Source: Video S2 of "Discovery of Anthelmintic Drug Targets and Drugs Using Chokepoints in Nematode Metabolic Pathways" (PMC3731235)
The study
The authors search nematode genomes for chokepoint enzymes, which catalyse reactions that consume a unique substrate or produce a unique product. They pick drug-like compounds known to target related enzymes in other organisms and test seven of them on the free-living nematode Caenorhabditis elegans, and also on parasitic nematodes.

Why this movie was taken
It belongs to the C. elegans compound screen and shows worms exposed to compound 1, perhexiline, a drug used for angina and listed as targeting carnitine palmitoyltransferase, an enzyme of fatty acid metabolism. Video S1 is the matching control. In the screen, L1 larvae were placed in microtitre wells with 50 µl growth medium, 1% E. coli and compound in DMSO (0.078 to 20 ppm); movement was measured by camera at 48 h and checked by eye at 72 h. Single panel, transmitted light through a microscope, no fluorescent marker. The dose, exposure time, worm stage, frame interval and scale of this clip are not stated, and no clock or scale bar is visible in the frames supplied.

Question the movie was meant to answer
How do the worms move and look in the presence of compound 1, compared with control worms?

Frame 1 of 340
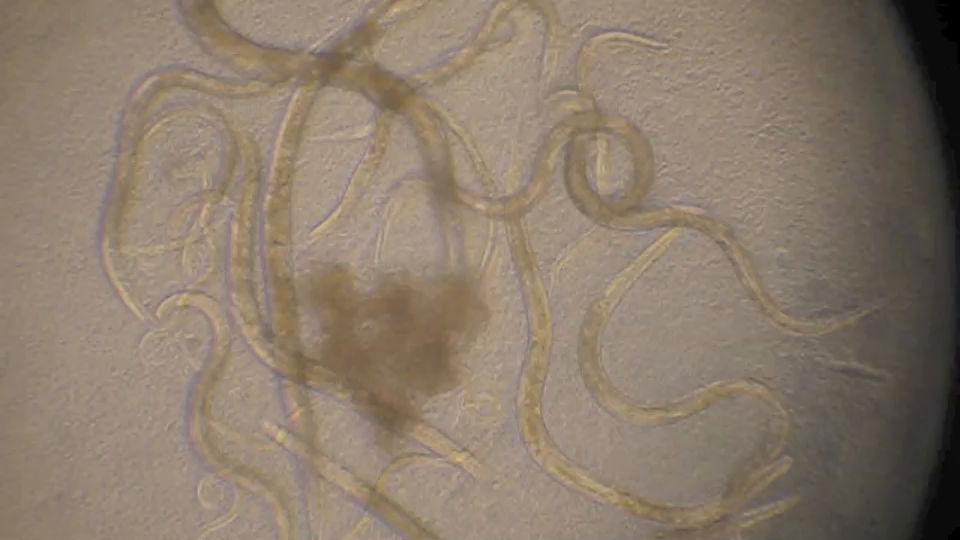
These are *C. elegans* in liquid, each a pressurised tube of cuticle, body-wall muscle, gut and gonad. Motor neurons contract the muscle on one side while inhibiting the other, and the cuticle and internal pressure turn that alternation into a travelling wave; in fluid, a healthy worm thrashes about twice a second. The muscle needs a steady ATP supply, partly from fatty acids that carnitine palmitoyltransferase (CPT) helps carry into mitochondria. Much of the worm's fat is stored in the intestine. Perhexiline is listed as a CPT inhibitor, so the test is whether treated worms lose movement or condition; movement alone cannot prove that CPT is the target, since the drug could act elsewhere.

At this moment the worms are structurally intact: bodies are smoothly curved rather than shrunken or burst, and the longer ones hold a granular, darker interior consistent with gut and its stores. Postures vary from shallow S-bends to a full loop, and none of this yet separates active swimming from a held pose. Long, thick worms lie among thin, tightly curled small ones, so ages are mixed; the small ones could be progeny or stunted larvae. The dense central clump is probably aggregated bacteria and debris, where worms may feed or gather.

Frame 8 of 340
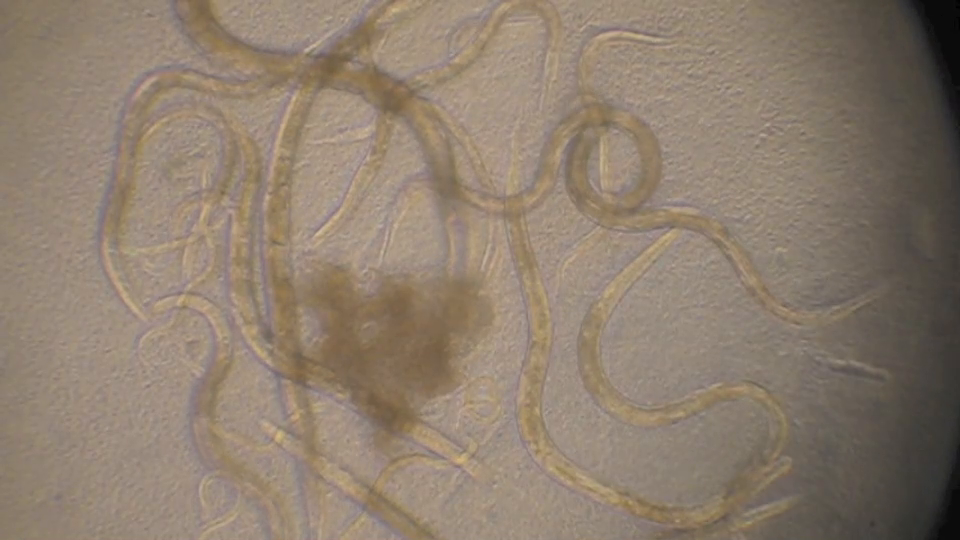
The small worms are still working their body-wall muscle, while the large ones mostly hold their bends. Among the thin worms crowded inside the big loop of an adult's body, the curves rearrange; the slender worm whose free end lies above the coiled adult extends that end and opens its curve, and small curled worms also change shape. Such local changes in bend suggest active muscle, so at least these animals are neither dead nor fully paralysed.

The long worms keep nearly the same S-bends and coil, with no bending wave running down the body. If this is ordinary video rate, seven frames cover about a quarter of a second, roughly half a healthy swimming cycle. The matching film of untreated worms supports that rate: a small worm there swings from one bend to the opposite one in about seven frames. The stillness here therefore hints at sluggishness, but some long untreated worms also hold a pose this briefly, so weak energy supply, altered neuromuscular drive and a normal pause all remain possible.

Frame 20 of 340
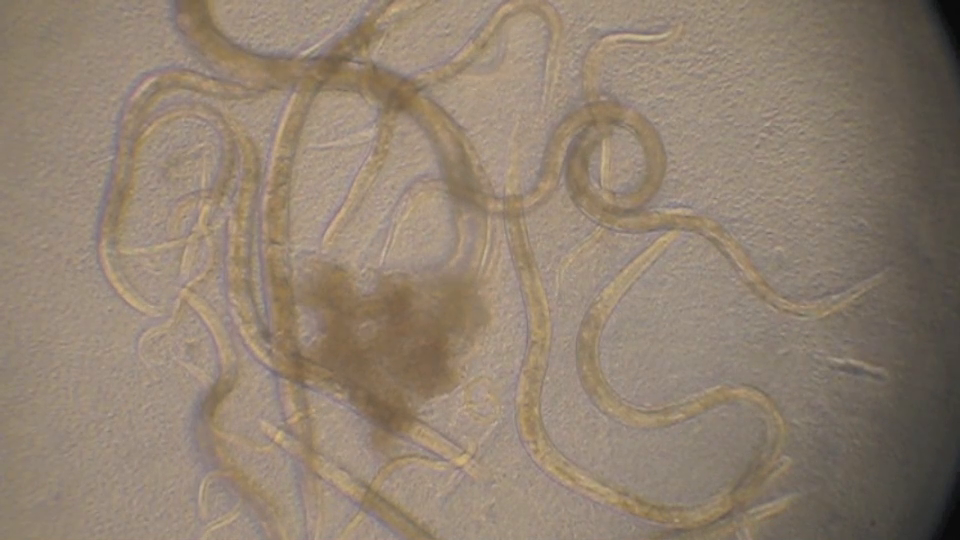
Movement is still confined to worm ends, while the larger bodies hold their bends. The slender worm beyond the coiled adult had its free end extended with the tip drooping slightly, and now the tip flexes the opposite way, so muscle on the other side has probably shortened there. One thicker worm, left of the bacterial clump, unrolls its arched end while the rest of its body barely shifts. That qualifies the earlier split: at least one larger worm can also move actively.

If these ends are heads, separate control of head muscles by the nerve ring could explain local bending without a body wave, but head and tail cannot be told apart here. The adult keeps its coil, and its tapered end swings only a little. At ordinary video rate this interval would approach a full swimming cycle, strengthening the impression of sluggishness. Entanglement or normal quiescence could also produce it, and nothing here singles out a CPT effect.

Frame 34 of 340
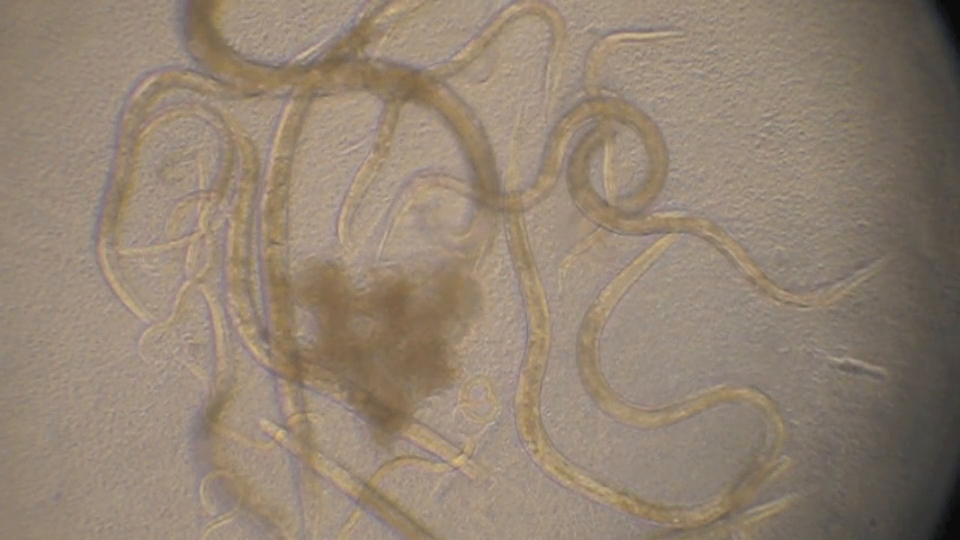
The thick arched worm is bending its free end hard beside the bacterial clump, the most vigorous contraction of this interval. The pale end, which had hung below the arch, curls into it and then repeatedly changes its hook. It blurs as it moves out of focus, so muscle contraction is probably swinging it through depth. The thin tapered arch beneath it, which looks continuous with the coiled worm, stays almost fixed. A neighbouring worm more gradually turns a nearly straight free end into a gentle curve.

Behind its hooking end the thick worm slowly reshapes its arch, the flank bowing outward, so large worms are not all locked in place. Its own muscle may be doing this, although contact with other worms could push it. The coiled adult and the long S-shaped worm beside it barely change. Excitation and contraction therefore still work in some animals, but vigour varies widely. Uneven drug effect, age and crowding could each explain that; none identifies CPT inhibition.

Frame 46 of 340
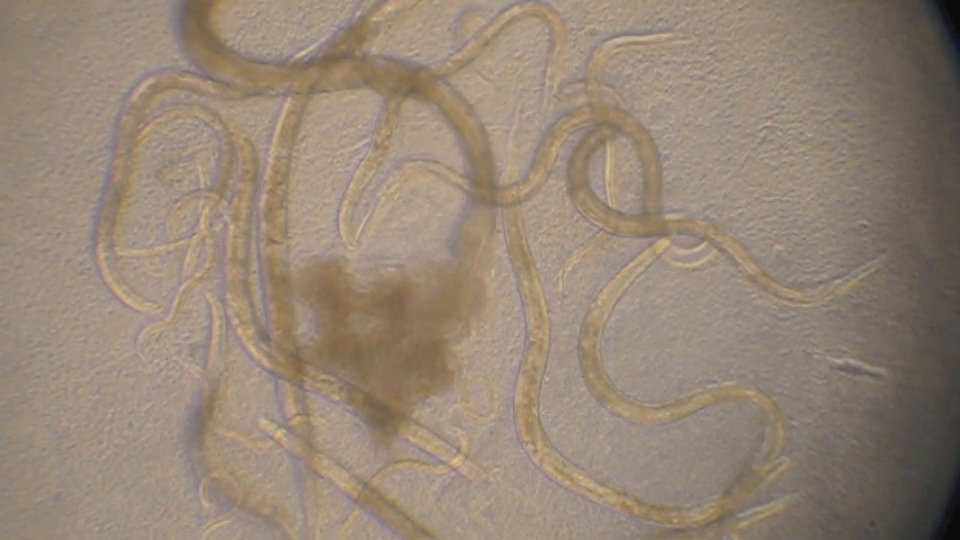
The coiled adult is now contracting muscle along its loop. Its outer flank changes gradually from a round curve to a straighter side with a sharper bend below, and a pale curved tip slides out beneath the coil and curls beside the neighbouring body. The tip continues from that flank as it crosses the lower limb, so it is probably the same worm's own end, swung out of the coil by the flank behind it. The limb running beyond the coil to a tapered tail hardly moves. This is slow, local reshaping rather than a swimming wave, so motor drive and contraction persist without coordinated thrashing here.

Beside the bacterial clump, the thick arched worm's free end tightens its hook over several frames, then uncurls and swings out of focus into a dark, drooping shape. The large S-shaped worms barely change. Reduced energy supply could fit this patchy movement, but so could entanglement or altered neuromuscular control.

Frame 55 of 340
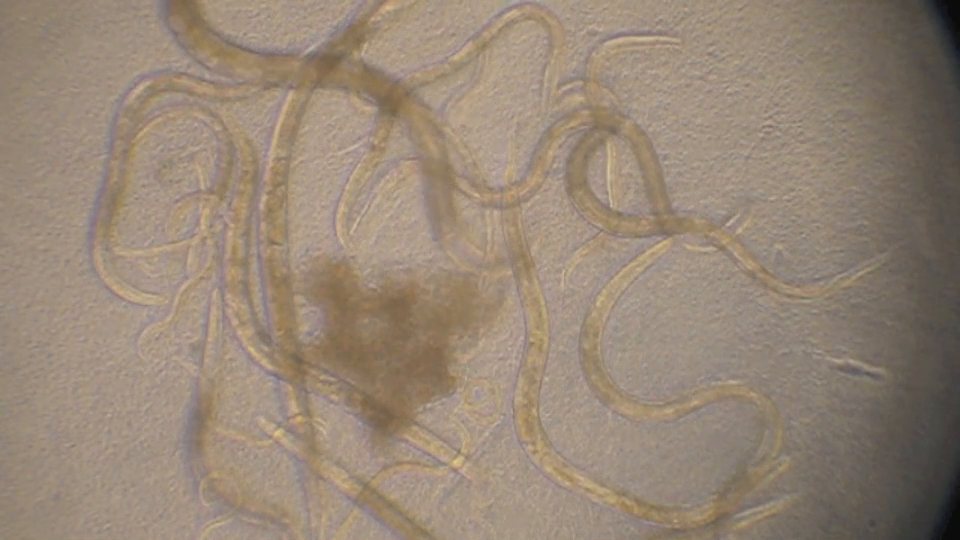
The thick arched worm now makes the strongest bend by a large worm so far. Its free end, which drooped toward the bacterial clump, sweeps under the arch and hooks the opposite way, against the upper part of the long S-shaped worm. The hook appears first, and the arch behind it then keeps flattening and shifting inward, as expected if one muscle side relaxes while the other shortens and the bend spreads from the end into the body. That looks like part of a body wave, though not a full swimming cycle. At ordinary video rate this reversal would take about a third of a second, so sluggishness does not apply equally to every large worm.

The coiled worm pushes its pale tip out across the neighbouring limb, hooks it, then straightens it, while the flank behind it straightens further. The S-shaped worms hold nearly the same posture. Motor circuits and muscle energy supply therefore still support brisk bending in some animals; whether stillness in the others reflects drug, entanglement or a pause remains open.

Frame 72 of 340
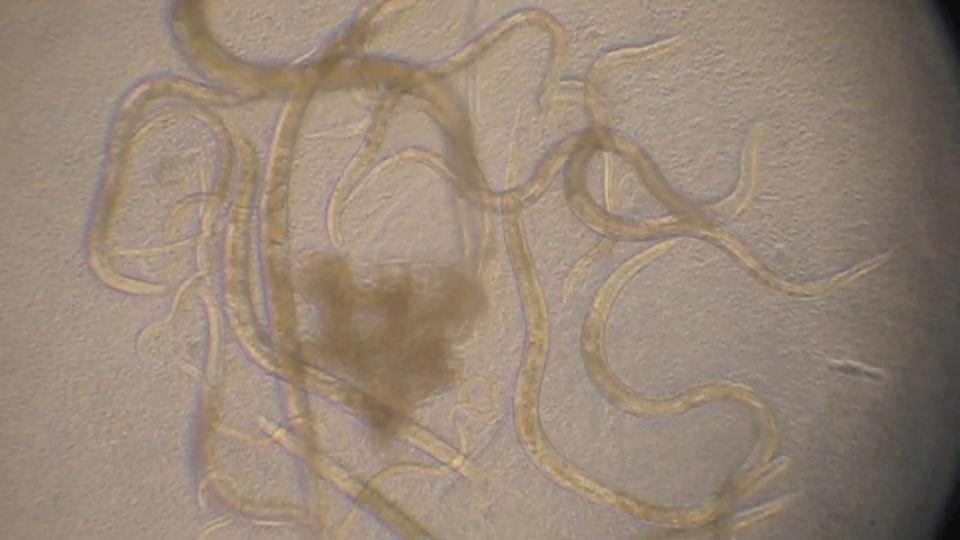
The thick arched worm completes the return half of its bend. Its muscle first holds the hook against the S-shaped worm, then the hook loosens, and in the last few frames the arch bulges outward quickly while the free end hangs almost straight beside the clump. The side that had shortened has probably relaxed while the opposite side took over, so alternating motor drive still works in this large worm. At ordinary video rate the interval is just over half a second, slow for a thrash, though contact with neighbours may hold it back. The clump's nearby edge draws in and rounds, probably pushed by the moving body.

The coiled worm slides more of its pale end out beyond the neighbouring limb, lengthening and curving it upward steadily as its outer flank straightens. The end is therefore being carried out by unbending of the coil, with perhaps some forward sliding, and the change is slow: the S-shaped worms barely move at all. Vigour is uneven even among large animals.

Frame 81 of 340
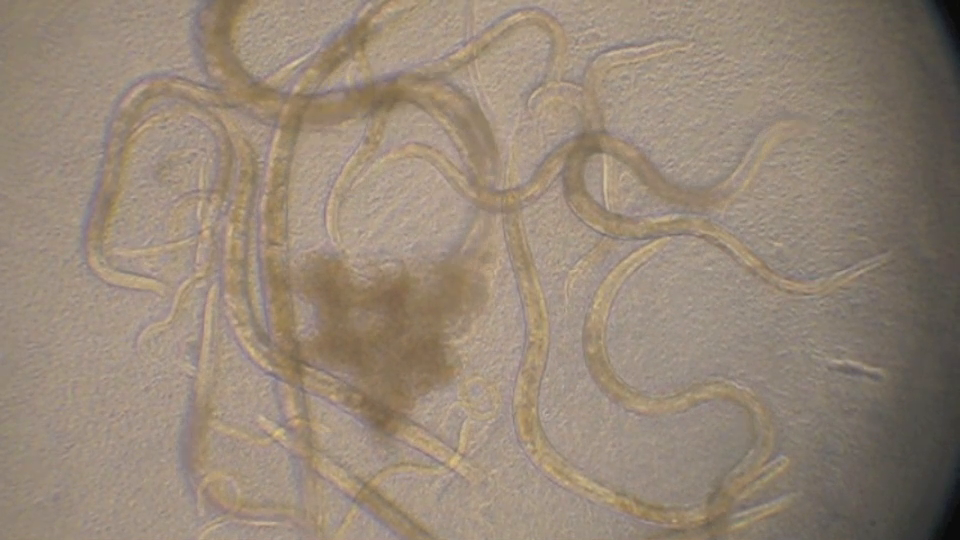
The thick arched worm passes its bends further toward its free end. The trough and the arch shift that way together, the trough deepens, and the end beside the bacterial clump swings from hanging almost straight to curving inward. That fits motor neurons driving opposite muscle sides in sequence. If the free end is the tail this is the direction of forward swimming; if it is the head, bends closing on it belong to backward movement, because in *C. elegans* forward waves run head to tail and backward ones tail to head (PMC5780044). A drift of the whole body would look similar. The worm has now carried alternating bends through a strongly curved body, so its muscle still has usable energy, despite crowding.

Beyond the coil, the coiled worm's upturned free end stays nearly unchanged at first, then quickly sweeps outward as it pulls clear of the neighbouring limb, so two overlapping bodies make up the coil. Small worms keep reshaping, one curling beside the coil. The long S-shaped worms barely move, so vigour remains uneven and a CPT effect unproven.

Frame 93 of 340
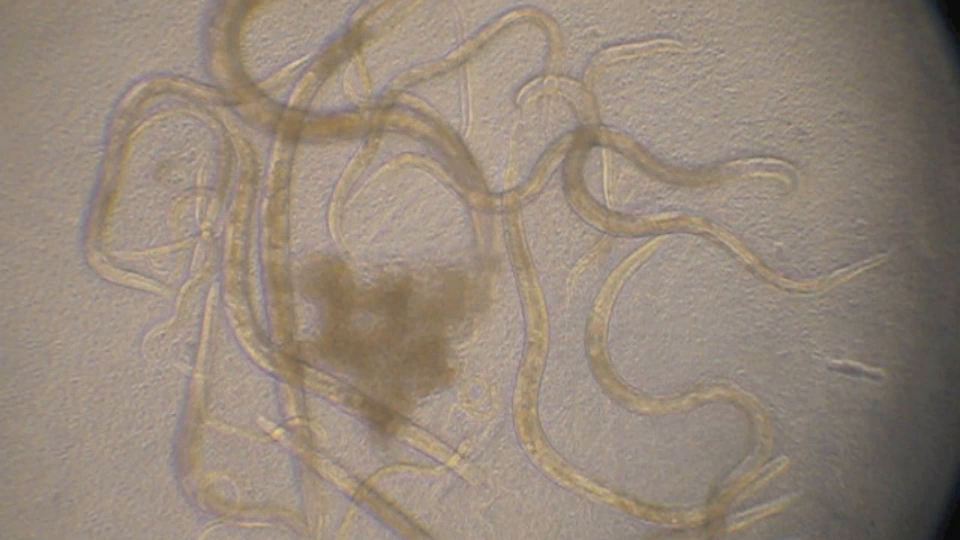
The worm whose free end lies beyond the coil now reverses its bend, so motor drive has shifted to the opposite muscle side. Its upturned end first stays extended, then swings down steadily, and in the last frames the tip hooks the opposite way while the body behind barely moves. At ordinary video rate this takes about 0.4 s: active, but local bending rather than thrashing. If this end is the head, it could be searching or steering.

The thick arched worm keeps passing its bend toward its free end. The arch sinks and flattens, the trough before it shifts toward the free end, and the end beside the clump changes from curving inward to hanging nearly straight. Opposite muscle sides acting in sequence would do this, though a drift of the whole body could contribute.

A small hooked worm near the coil widens its curve, while the long S-shaped worms still hold their posture. Excitation and contraction persist in some worms, without showing whether CPT is inhibited.

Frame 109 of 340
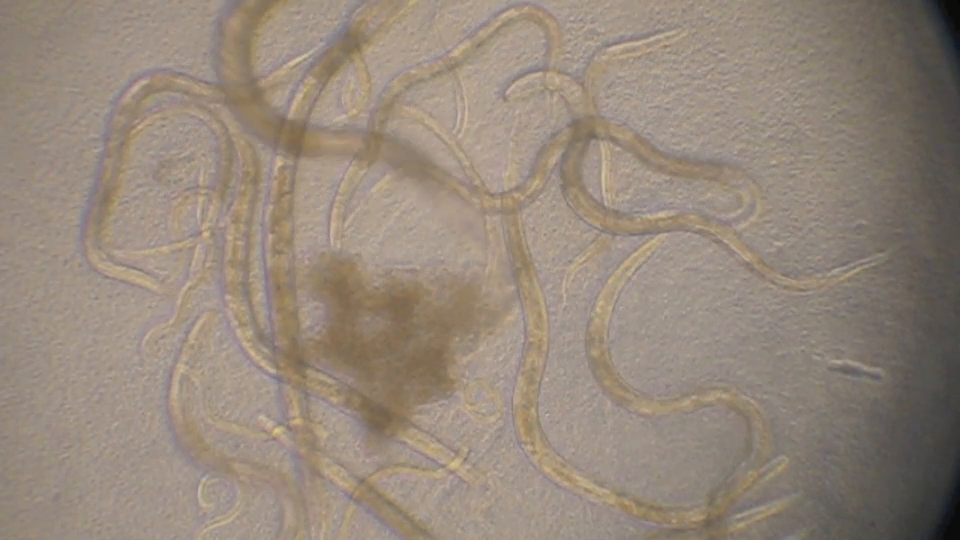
The thick arched worm completes another phase of its bend. The trough deepens slightly while its descending limb blurs and lifts out of the focal plane, then in the last few frames the arch collapses into a descending diagonal. The slow start and quick finish fit one muscle side releasing as the opposite side shortens, though crowding may have delayed the release. The clump's nearby edge spreads outward, probably dragged or pushed by the moving end. The thin arch beneath is no longer distinct, either moved or hidden by the thick body.

Beyond the coil, the free end keeps shortening the same muscle side, steadily tightening its hook into a hairpin against a neighbouring limb. At lower left, a worm with a nearly straight flank bends gradually into a C. The lower S-shaped bodies on the far side of the clump stay still. More worms than first thought can bend deeply, which argues against general paralysis, but sustained rhythmic swimming is still not evident.

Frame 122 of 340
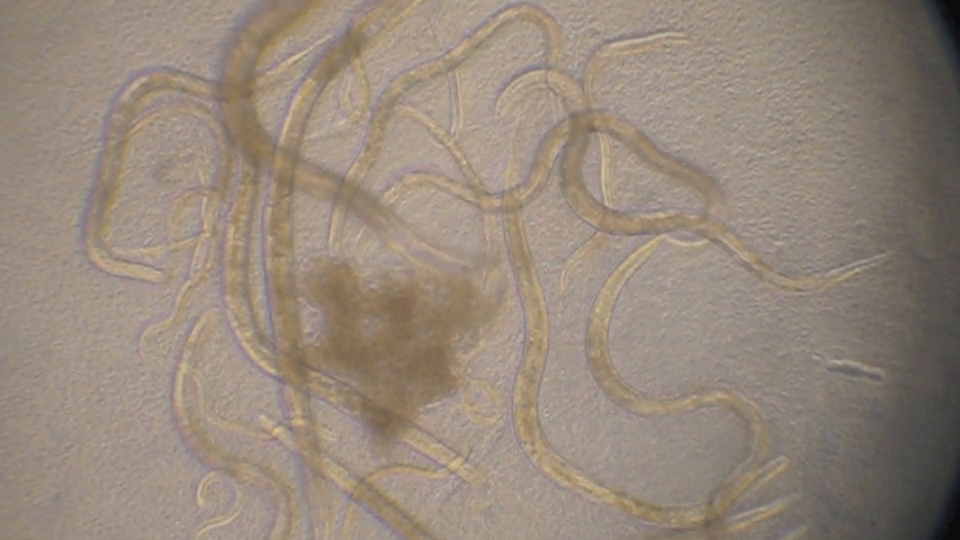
The thick worm carries its bend on toward its free end, as expected if muscle activation runs along alternate sides of the body. The free end first sweeps down toward the clump and comes into focus, fast over the first few frames; the body behind then settles more slowly into a steeper diagonal, and the tip turns the opposite way along the clump's upper edge. A new opposite bend is therefore starting at the tip as the old arch disappears. The thin arch reappears as this body moves off it, so it had been hidden.

Beyond the coil, the worm that had made a hairpin keeps curling: its outer loop shrinks inward and a pale curved piece, probably the same end, emerges on the other side of the neighbouring limb. Such a deep bend needs strong one-sided contraction, though the worm could also be sliding through the tangle. This tucks the end back under the coil from which it had swung out earlier.

The small hooked worm opens its hook slightly, while the long S-shaped worms remain still. Several animals thus retain forceful bending, but that cannot tell us whether CPT is inhibited.

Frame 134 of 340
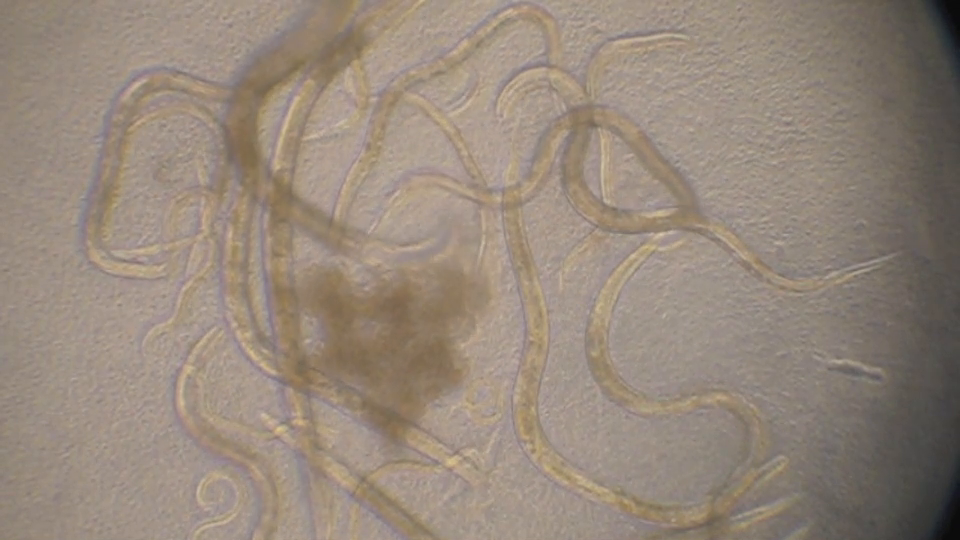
The thick worm now flexes its free end faster than the body behind it. Its tip lies along the clump's upper edge, curls upward over the first few frames, drops back to nearly straight, then curls up again. At ordinary video rate that is about two tip upswings in 0.4 s. In *C. elegans*, head muscles get finer, partly separate control from the nerve ring and can swing the nose during foraging, so this end is probably the head, perhaps probing the bacteria. Contact with the clump could also deflect it.

Behind it, the main bend deepens more steadily and moves closer to this end. In other work bends run head to tail in forward movement and tail to head in reverse (PMC5780044), so if this is the head, the slow body wave is probably a backing one.

Beyond the coil, the hairpin worm draws its outer limb inward and the loop narrows steadily. A small worm under the upper arch bends from nearly straight to curved, and the worm at lower left tightens its C. The long S-shaped worms stay still. Quick alternation at the tip argues against severe energy failure in this animal, but does not test CPT inhibition.

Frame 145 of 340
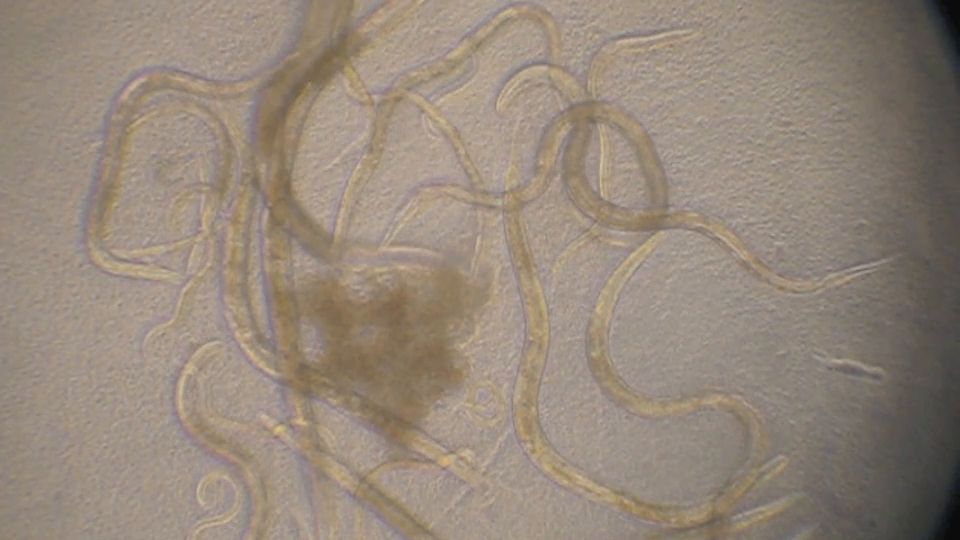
The thick worm's probable head keeps flexing while the bend behind it moves slowly, again fitting partly separate control of head and body muscle. Its tip starts curled upward, drops quickly toward the clump's edge, then lifts and settles almost straight along the top of the clump. This amounts to one downswing and a partial return, with less swing at the end than before. Probing the bacteria could explain it, but so could the clump blocking the tip. The limb behind shifts steadily inward and becomes a smoother, rounder curve, consistent with sustained shortening along its inner side, or sliding.

Beyond the coil, the coiled worm's narrowing loop loses its pointed corner and becomes a small, rounded ring while the far tapered tail of the neighbouring body stays in place. Bending spread more evenly along the body would do this without much forward travel. The worm at lower left curls its tip further over. The long S-shaped worms remain still, so vigour stays uneven.

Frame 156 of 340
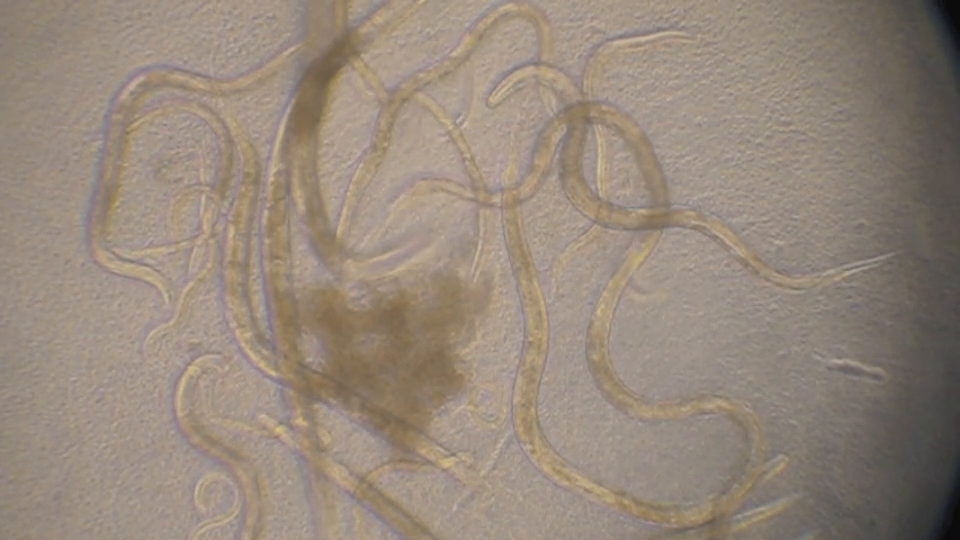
The thick worm is now bending its probable head and the body behind it toward the same side, so muscle on the inner flank is probably shortening along a longer stretch. The head first dips slightly along the clump's upper edge, then lifts clear of it over the second half of the interval and blurs at the end. The dark limb behind moves inward more steadily, and the corner between them opens into a smooth U. The whole clump shifts away a little as this happens, so the bending body probably pushes against it. This weakens the idea that the clump alone stops the head's swing.

The coiled worm's pale tip, tucked beneath the lower limb of the coil, swings out on its far side again. A tiny worm inside the arch comes into view as a hooked rod, then shifts and fades from focus within a few frames, probably swimming through depth. At the left-hand loop, the lower free end turns from inward to downward.

The long S-shaped worms still hold their posture. Small and large animals alike retain contraction, without telling us whether CPT is inhibited.

